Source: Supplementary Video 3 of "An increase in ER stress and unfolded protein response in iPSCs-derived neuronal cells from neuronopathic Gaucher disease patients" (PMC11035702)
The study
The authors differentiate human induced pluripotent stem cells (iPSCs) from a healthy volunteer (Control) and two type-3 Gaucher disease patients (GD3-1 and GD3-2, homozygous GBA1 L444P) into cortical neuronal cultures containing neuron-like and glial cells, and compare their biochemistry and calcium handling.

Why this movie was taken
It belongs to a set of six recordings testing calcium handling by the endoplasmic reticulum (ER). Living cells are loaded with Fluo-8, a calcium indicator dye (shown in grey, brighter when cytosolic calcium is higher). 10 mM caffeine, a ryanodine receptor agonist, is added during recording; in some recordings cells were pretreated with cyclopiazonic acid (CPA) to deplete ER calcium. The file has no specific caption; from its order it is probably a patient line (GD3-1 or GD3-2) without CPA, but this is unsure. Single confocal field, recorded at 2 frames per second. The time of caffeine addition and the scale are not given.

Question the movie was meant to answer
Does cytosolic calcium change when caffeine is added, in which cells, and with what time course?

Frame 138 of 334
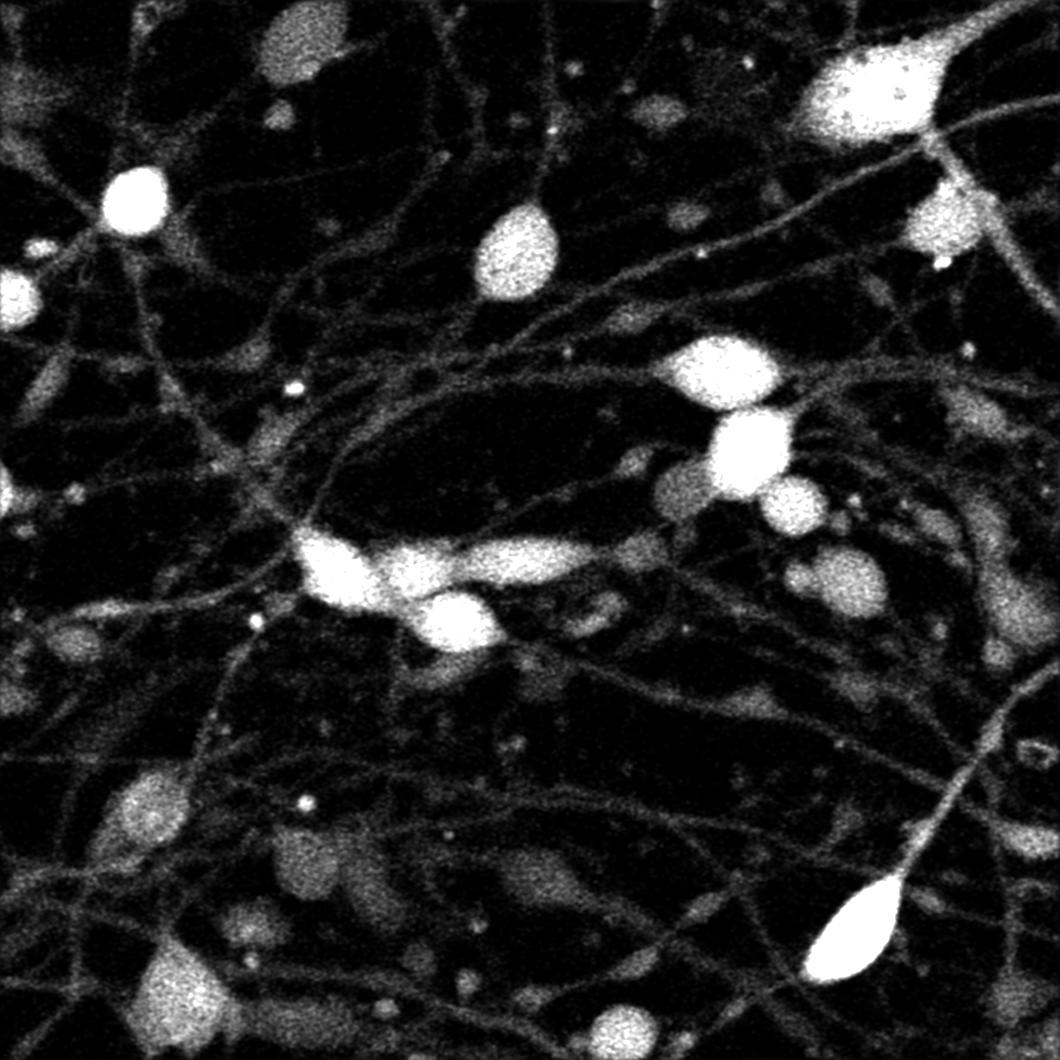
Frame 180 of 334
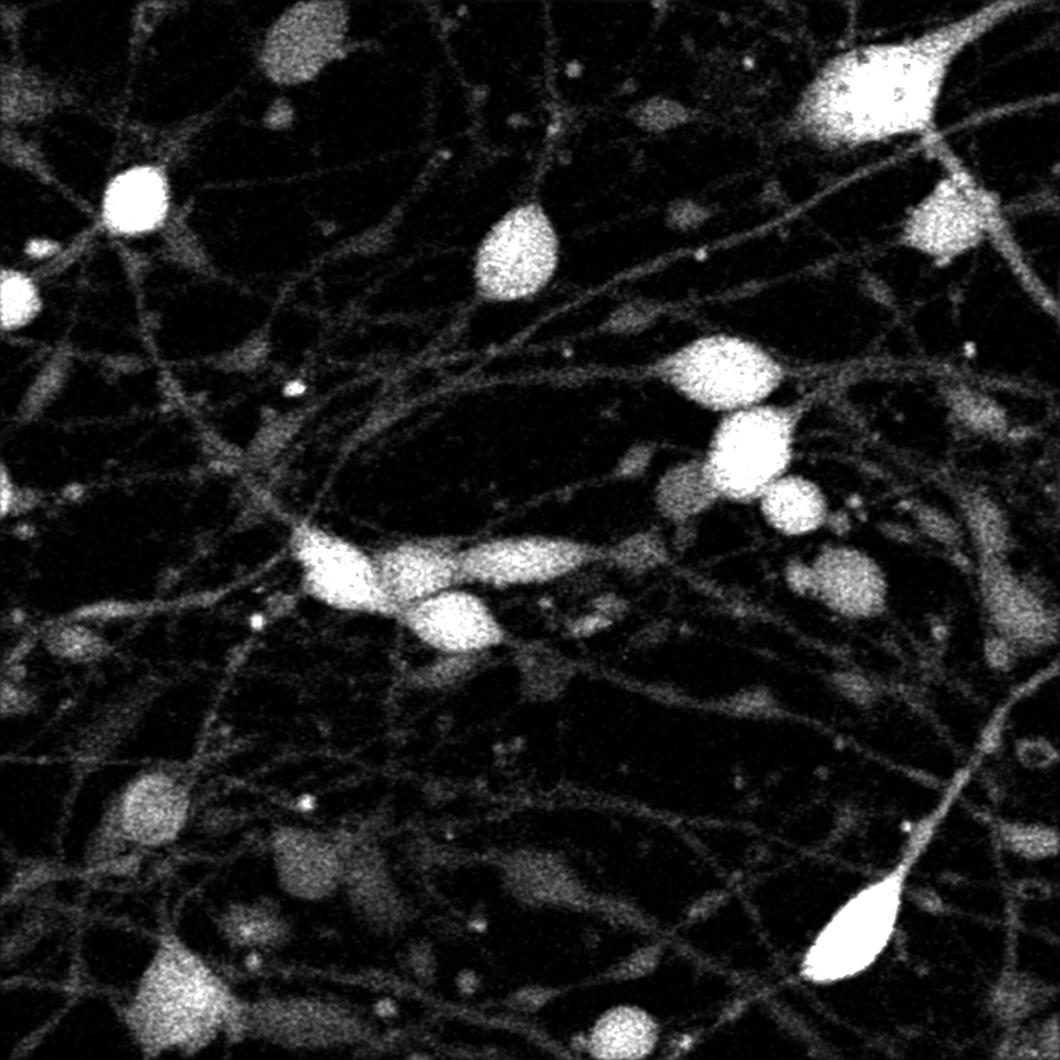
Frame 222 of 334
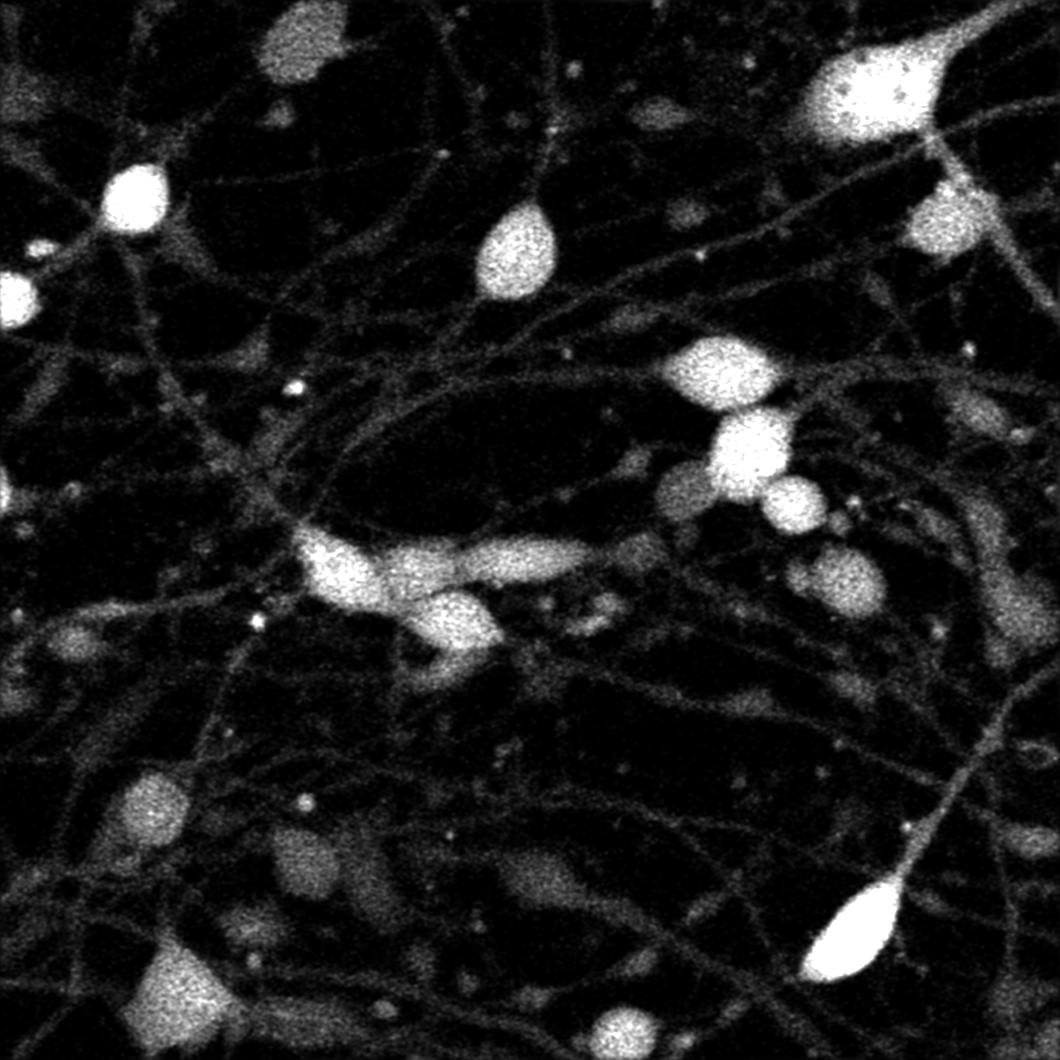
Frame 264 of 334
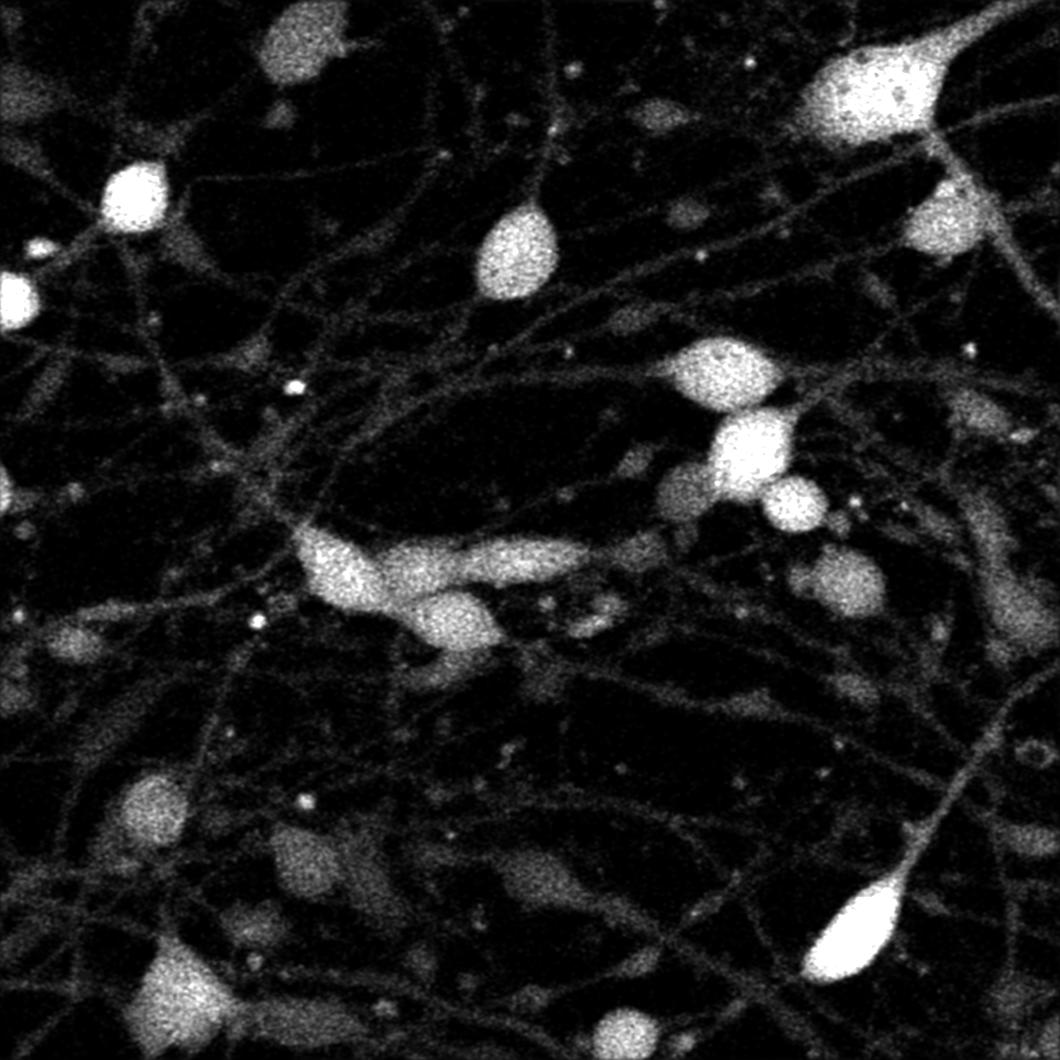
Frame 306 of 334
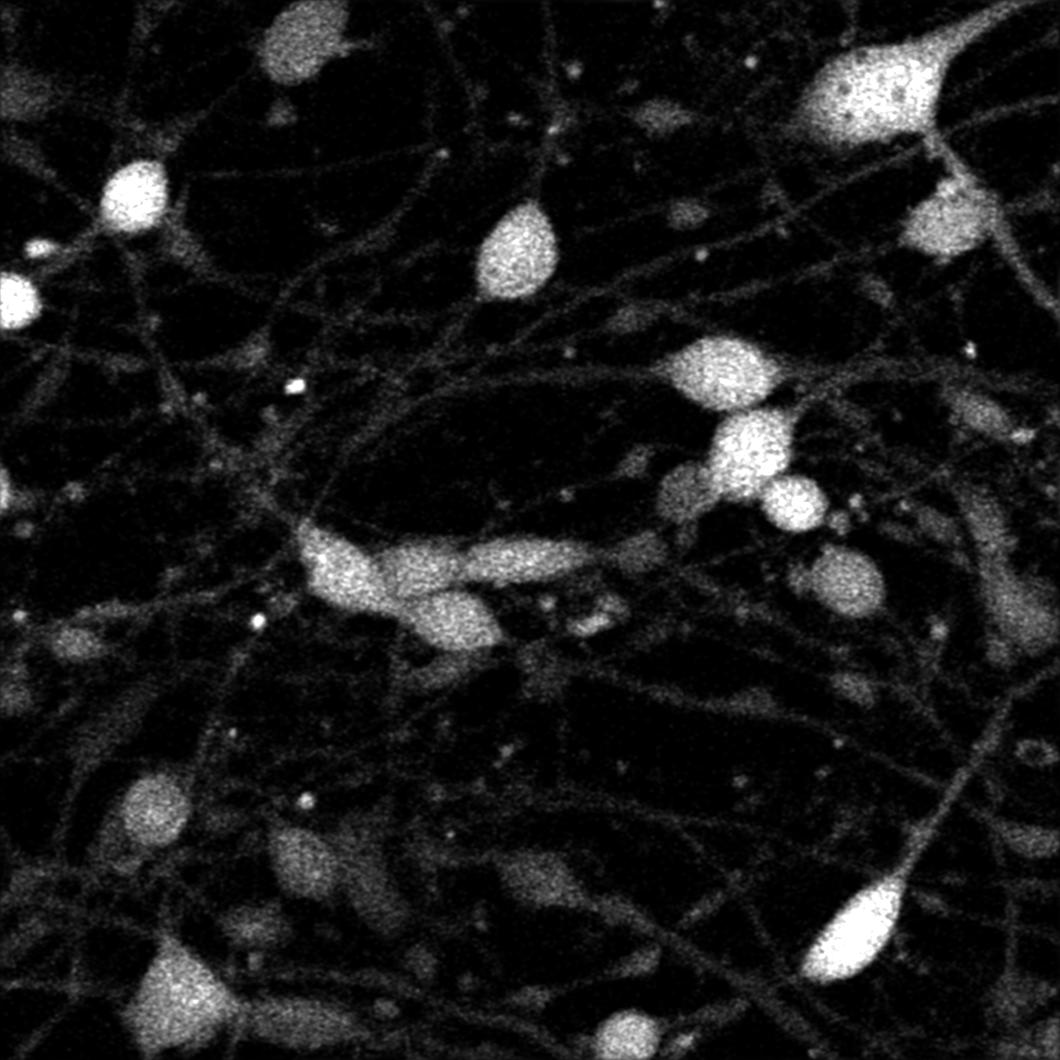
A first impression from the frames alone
Abrupt second calcium transient in one thin cell, about 85 s after the presumed caffeine arrival, with no matching rise in its neighbours. Seen: this structure rises gradually (about frames 52-66) and fades. It then brightens sharply between frames 191 and 200 and largely clears by about frame 222, while the soma it touches keeps falling smoothly. Established: caffeine that stays in the bath keeps ryanodine receptors sensitised and usually lowers ER content; it also tends to inhibit IP3 receptors. Inference: a fast second event means that this cell refilled a releasable store or admitted calcium. The first and second rises have different speeds, so they may have different triggers. It may be glial, or a process sensing transmitter or ATP from the still-loaded soma above it. It is the only clear secondary event in the movie.

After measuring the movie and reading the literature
One nerve-like cell flashes calcium again during caffeine
In one of 66 outlined cells in a Gaucher patient culture, a thin two-ended cell fired a second, very abrupt calcium flash a minute or more after caffeine arrived; two healthy-donor cells also rose again, more slowly, and the paper's own figure already plots one of those.

The cause of this event is untested: no zero-calcium, blocker or fast-imaging control exists in the file, and cell type was not stained in the field.

What is seen is firm. During a caffeine challenge of patient-derived (GD3-1) cultures, 58 of 66 outlined cells rise, and one of the 66 later does so again. It lies under the lower soma of the central chain. Its first response peaks near frame 64 and decays; between frames 191 and 193 it jumps from 82 to 178 grey levels, above its first peak of 154, and then decays with a constant of about 19 frames against about 70. There is no image shift, and the whole-field steps fall at other frames.

Two details of the first reader's note change. The structure is a complete spindle-shaped cell with a thin process at each end; the body lights first, then both processes. And it is not quite alone: a small faint body near one process rises weakly and more slowly just afterwards. The soma above shows no rise but is partly saturated.

Late re-rises are not peculiar to this movie. Two Control cells have them, and the authors plot one as the red Control trace in Fig. 4a, without comment in the passages read. I found none in 55 GD3-2 cells. One CPA-treated GD3-1 cell rises late for the first time, although CPA is said to have abolished release. These counts, one movie per condition, give no link to Gaucher disease.

The abruptness is what remains. The second rise takes 1-2 frames; Control re-rises take about 25 (one segment 8). But abruptness is relative: first responses to caffeine in other cells can rise in 4-6 frames.

Two causes fit. A partly refilled store, sensitised by caffeine, may discharge again (about 50%): repeated release in sustained 10 mM caffeine, dependent on store-operated entry, is published in retinal cells. Or the cell fired a burst of action potentials (about 37%), which suits the fast rise and decay. Isolated store-dependent transients are published in differentiating human neural cells. A glial response to the neighbour is less likely given shape and onset.

The delay is about 85 s at the stated 2 Hz but about 60 s by the figure's scale bar. This is a real single-cell event of a known kind; only its speed in this setting is new.

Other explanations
1) Action-potential burst with voltage-gated calcium entry, with or without ER amplification (about 37%). SEEN for: 0.5-1 s rise over the whole body, two thin processes, fast decay. SEEN against: one event only, and no cell among those segmented in any of the six movies changed by more than 20% in frames 1-14 before caffeine, though 7 s is too short to exclude rare firing. Untested: tetrodotoxin, voltage.
2) Glial or progenitor IP3/ATP event set off by the loaded neighbour (about 8%). For: contact; S100b-positive cells exist in the cultures. Against: bipolar shape, body-first onset, no visible change in the soma (partly saturated). Untested: staining, P2 and IP3 blockers.
3) Membrane damage (about 3%). Against: decays back, shape unchanged.
4) Focus, gain, drift or display artefact (under 2%). Against: shift 0.05 px or less, steps at other frames, change confined to one cell.
The slower rise of the small body at (608,600) could be its response to this cell or part of the same cell; one case, undecided.

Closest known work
Nearest, opened: PMC11035702 (source): same assay, a Control cell with a late second transient plotted in Fig. 4a; slow, another line, not discussed.
Nearest mechanism, opened: PMC4053414: carp horizontal cells under sustained caffeine oscillate; at 10 mM about 2.9 transients in 60 s, then stable near 3; blocking store-operated channels abolished it. Same principle; differs in species, cell and number of peaks.
Opened: PMC5671755: isolated spontaneous, thapsigargin-sensitive transients in over 55% of differentiating human midbrain stem cells; no caffeine in the passages read.
Opened: PMC9795003: 10 mM caffeine release in hippocampal neurons; no second transient in the passages read.
Opened: PMC11135129: 20 uM caffeine, astrocytes; differs in dose and form.
Abstract openings only: PMC6642203, PMC4751977.
Left as new: only that one GD3-1 bipolar cell re-fires within 1-2 frames.

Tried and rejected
Focus or gain step and drift: rejected. Movement of the soma above: rejected, the change is a separate spindle with its own processes. Entry along one process: not seen at 2 frames/s. 'About 20 times faster, unlike anything else' from my first draft: narrowed, because first responses of other cells rise in as little as 4-6 frames (two low-grade exceptions were 3 and 5 frames in Control and GD3-2+CPA). A disease link: rejected on the counts. The segmentation merges part of this cell with the soma above and gave it only 0.46 dF/F0; it did find the event, so it works as its own positive control, but faint thin cells could be missed. Fast-search hits in video 2 are mostly low-strength noise. Seven literature searches found no report of this exact event (a check and 37 included), within title and abstract matching.

